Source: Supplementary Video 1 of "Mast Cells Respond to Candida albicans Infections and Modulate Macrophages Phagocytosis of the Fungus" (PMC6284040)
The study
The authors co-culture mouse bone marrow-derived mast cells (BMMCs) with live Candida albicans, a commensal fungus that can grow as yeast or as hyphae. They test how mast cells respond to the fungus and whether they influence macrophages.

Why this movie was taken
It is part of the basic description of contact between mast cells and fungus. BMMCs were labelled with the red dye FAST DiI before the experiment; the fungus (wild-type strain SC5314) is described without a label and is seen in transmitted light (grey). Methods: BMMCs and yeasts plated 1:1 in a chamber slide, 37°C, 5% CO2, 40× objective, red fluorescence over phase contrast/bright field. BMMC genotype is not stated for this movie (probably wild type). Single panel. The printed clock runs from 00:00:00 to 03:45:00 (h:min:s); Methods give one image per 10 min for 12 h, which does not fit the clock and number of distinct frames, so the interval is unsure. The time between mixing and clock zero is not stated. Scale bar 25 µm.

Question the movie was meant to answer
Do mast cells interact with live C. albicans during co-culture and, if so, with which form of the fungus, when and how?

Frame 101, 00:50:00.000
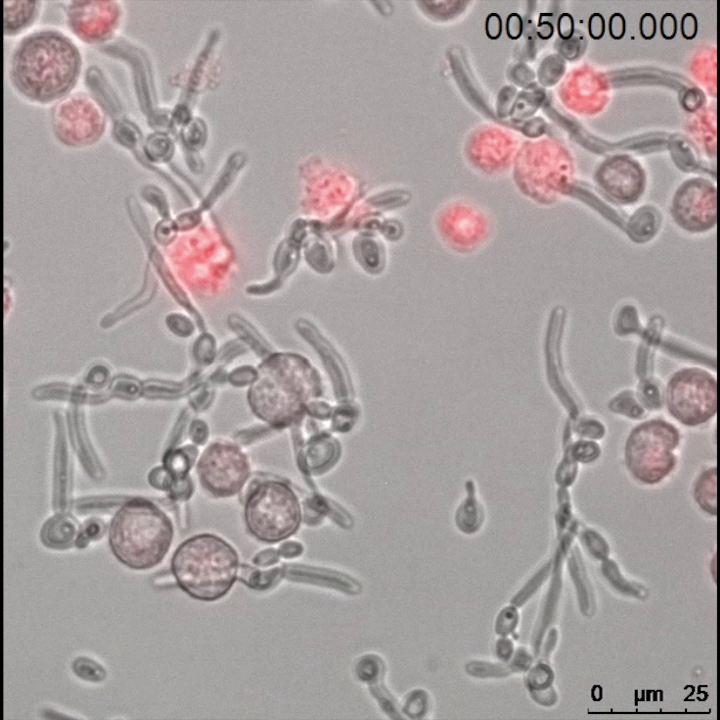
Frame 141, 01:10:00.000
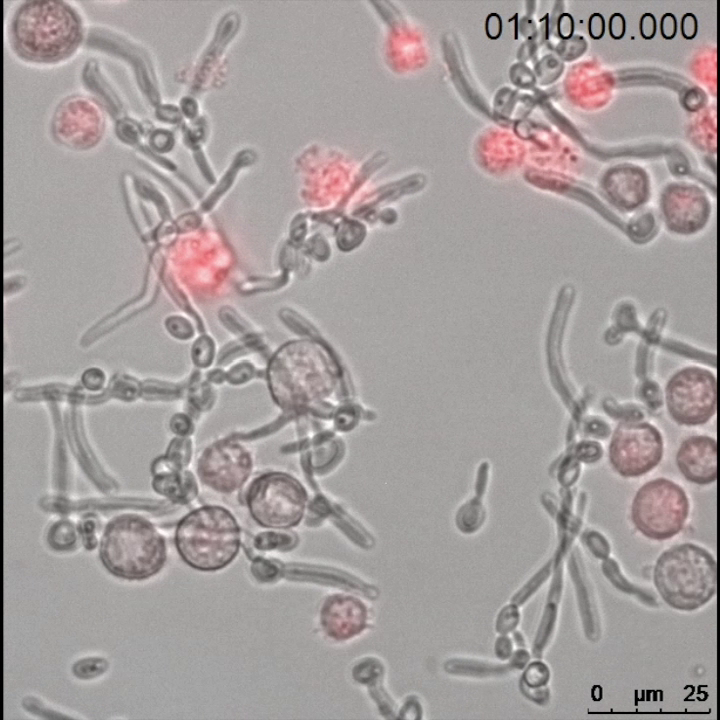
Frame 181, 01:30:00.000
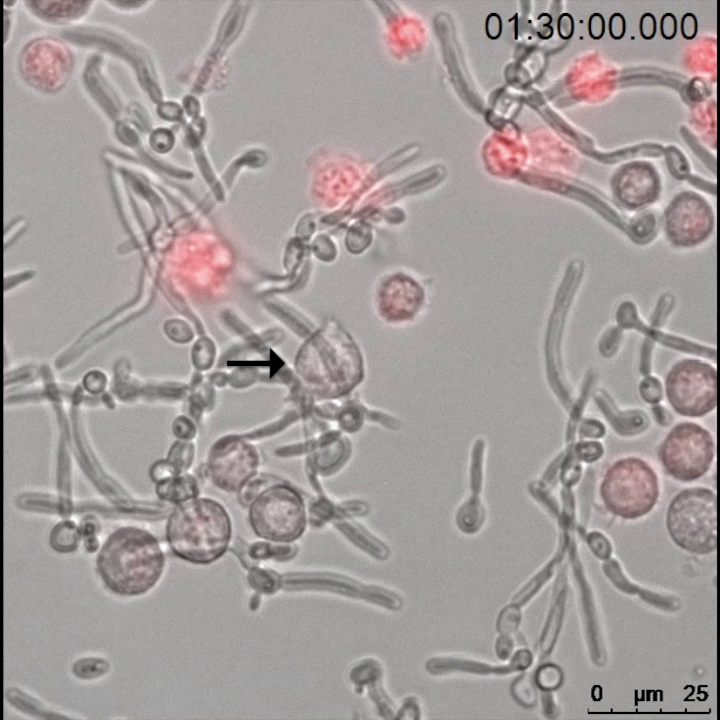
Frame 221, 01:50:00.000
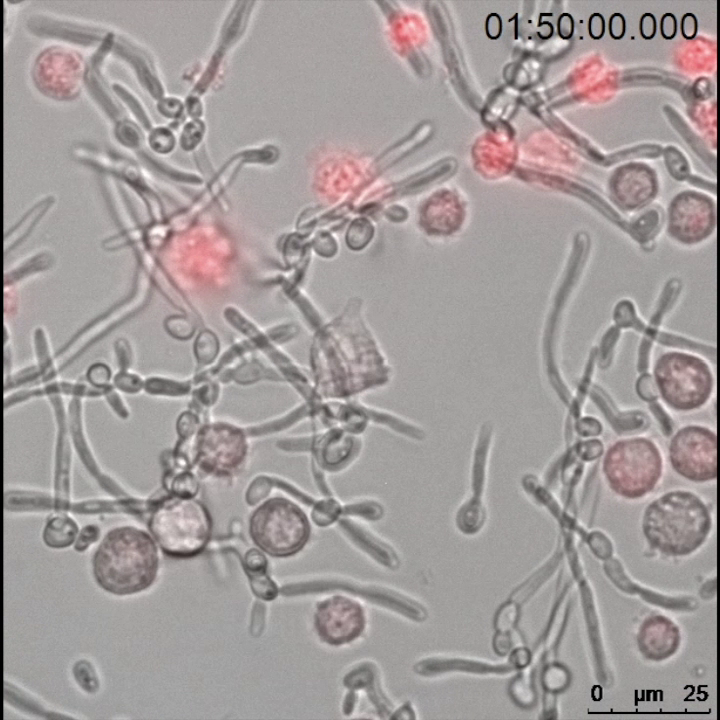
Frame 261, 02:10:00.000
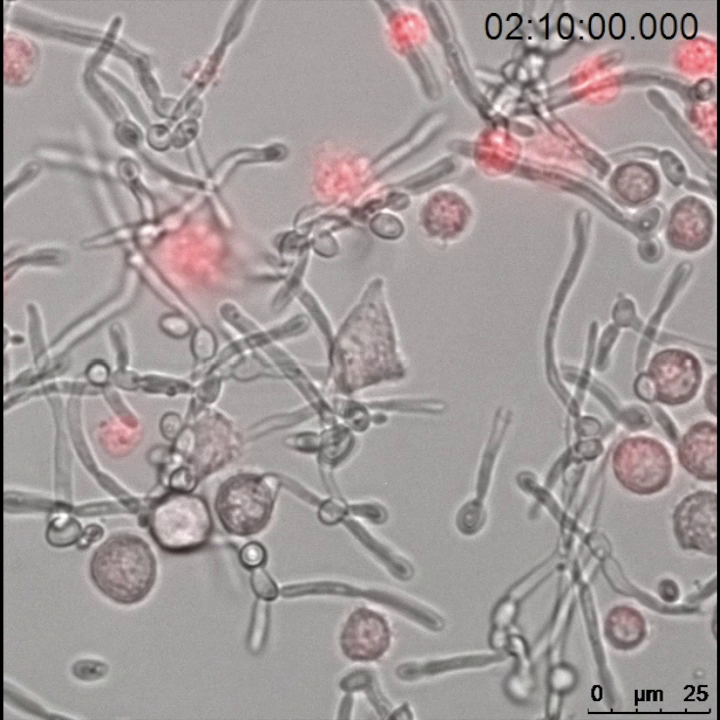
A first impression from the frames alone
Three mast cells abruptly lose optical density, each after lying across hyphae, and then follow different fates. Seen: three round, granular mast cells each turn pale within about 5-10 min while neighbours stay granular. All three showed bars or lines of crossing filaments beforehand: the first from about 00:50 (about an hour), the second from about 03:05, the third from about 03:10-03:20. The first then stays round and strongly refractile for two hours, the second collapses into a ragged sheet, and the third turns ragged as the movie ends. Established: mast cells can degranulate, hyphae can damage host membranes, and mast cells can release DNA traps. Inference: hyphal contact for tens of minutes may lead to a sudden permeability or granule-loss step. The differing fates may mean swelling or content loss without rupture in one cell and rupture or trap release in another. Other barred cells moved off unharmed, so crossing is not sufficient.

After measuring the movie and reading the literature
Mast cell "clearing" looks mostly like refocusing
Of three mast cells said to lose their contents after lying across fungal filaments, one probably only moved out of focus, one truly changes shape from an unknown cause, and one never turns pale.

No z-stack, viability dye, DNA stain, granule probe or fungus-free film exists, so causes here are inferred. The claim is that three mast cells lying across Candida hyphae suddenly lose optical density through a permeability or granule-loss step. Two of three turn bright within one 5-min interval; none of the three clearly loses integrated density.

Cell 1 pales at its centre between 01:45 and 01:50 while its neighbour stays granular. The core rises by about 28 grey levels, the rim darkens by about 20, and intensity over the whole cell is unchanged (-13.8±0.8, -12.9±0.9). In a simulation with assumed optics only defocus, among the changes tried, gives this combination: lost absorption shrinks the integrated deficit, and lost refractive index does not brighten the core. Attached yeast change to ringed, bright forms from the same step, and other cells and hyphae blur as the mat thickens. I infer that the fungus displaced an intact cell, about 75% likely. Against this: the onset is abrupt, the red signal falls by about 30%, and a nearby yeast used as a real control did not conserve its integrated intensity (-12.5 to -42.2), although it grows and lies beside other fungus.

Cell 2 truly changes shape. It brightens between 03:25 and 03:30, is notched and then pointed, and has lost its round form by 03:45. Its integrated deficit tends to shrink, but overlying hyphae make this unreliable. Collapse is about as likely as not; the main rival is spreading over hyphae, which two other cells in this field do.

Cell 3 does not clear; its core and integrated values stay within or next to their earlier range. Only the last image shows an irregular outline, so no fate can be assigned.

All three had bars beforehand, but so did at least two that stayed granular: cell 1's left neighbour, barred at 01:40-01:45 and granular afterwards, and the cell below cell 3, barred at 03:20-03:40 and evenly granular at 03:45. Not all barred cells were counted.

The source paper reads this field as frustrated phagocytosis (Figure 2A), finds no significant degranulation to 2 h (Figure 3A), and does not describe clearing in the passages searched. Hyphal rupture of human mast cells, in 15-20% of cells, was already filmed (PMC4507480). What could be new is one unproven mouse case. The shared step is not supported.

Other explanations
1) Hypha-induced permeabilisation or lysis as one shared cause: about 5-10%. For: known in human mast cells (PMC4507480), fits cell 2 and the red fall in cell 1. Against: cell 1 becomes more refractile for two hours with unchanged integral; cell 3 does not clear. For cell 2 alone about 50%; for cell 1 about 10%.
2) Degranulation: about 10% for cell 1. For: granular texture disappears. Against: defocus hides texture too; simulated absorption loss changes the integral, the movie's does not; source bulk assay shows no significant release to 2 h, which cannot exclude single cells.
3) Extracellular trap: about 5% for cell 2. For: ragged end; traps seen at 6 h in human mast cells, rarely above 5% of cells. Against: no DNA stain, no fibres resolved.
4) Spreading on hyphae (frustrated phagocytosis): about 35% for cell 2. For: 2 other cells here do so, the arrowed cell and one that flattens from about 01:55. Against: cell 2 has no sharp outline at the end.
5) Global focus, lamp or frame artefact: under 3%; neighbours stay granular, background steady.

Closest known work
Nearest: PMC4507480 (opened; human mast cells, DiI-labelled, live microscopy): extracellular hyphae growing to the cell cause membrane collapse with loss of dye in 15-20% of cells; outgrowth in about 1%; 50% death by Sytox at 10 h; traps at 6 h. Same: hyphal contact, then mast-cell collapse, as cell 2 may show. Differs: human cells, GFP fungus, dye loss as readout. Left as new: at most one unproven mouse instance.
PMC6284040 (source, opened): same movie; engulfment, no clearing.
PMC6189146 (not opened, abstract only): candidalysin causes cytolysis of mononuclear phagocytes; mechanism lead, other cell type.
PMC3430864 (not opened, abstract only): partial engulfment of hyphae without macrophage lysis.

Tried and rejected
Circle tracking lost cells 2 and 3; replaced by hand positions with local recentring. First yeast series jumped between objects; repeated with seeded tracking, and integrated deficit still not conserved, so the yeast supports the reading only by appearance. First sector integral gave NaN, redone. Cell 2 sector values contaminated by hyphae. The fourth, flattened cell was not measured. In the simulation, integrated intensity is unchanged by index loss as well as by defocus, so it tests absorption only. Lamp, saturation and repeated frames do not explain the step. One script failed on import.

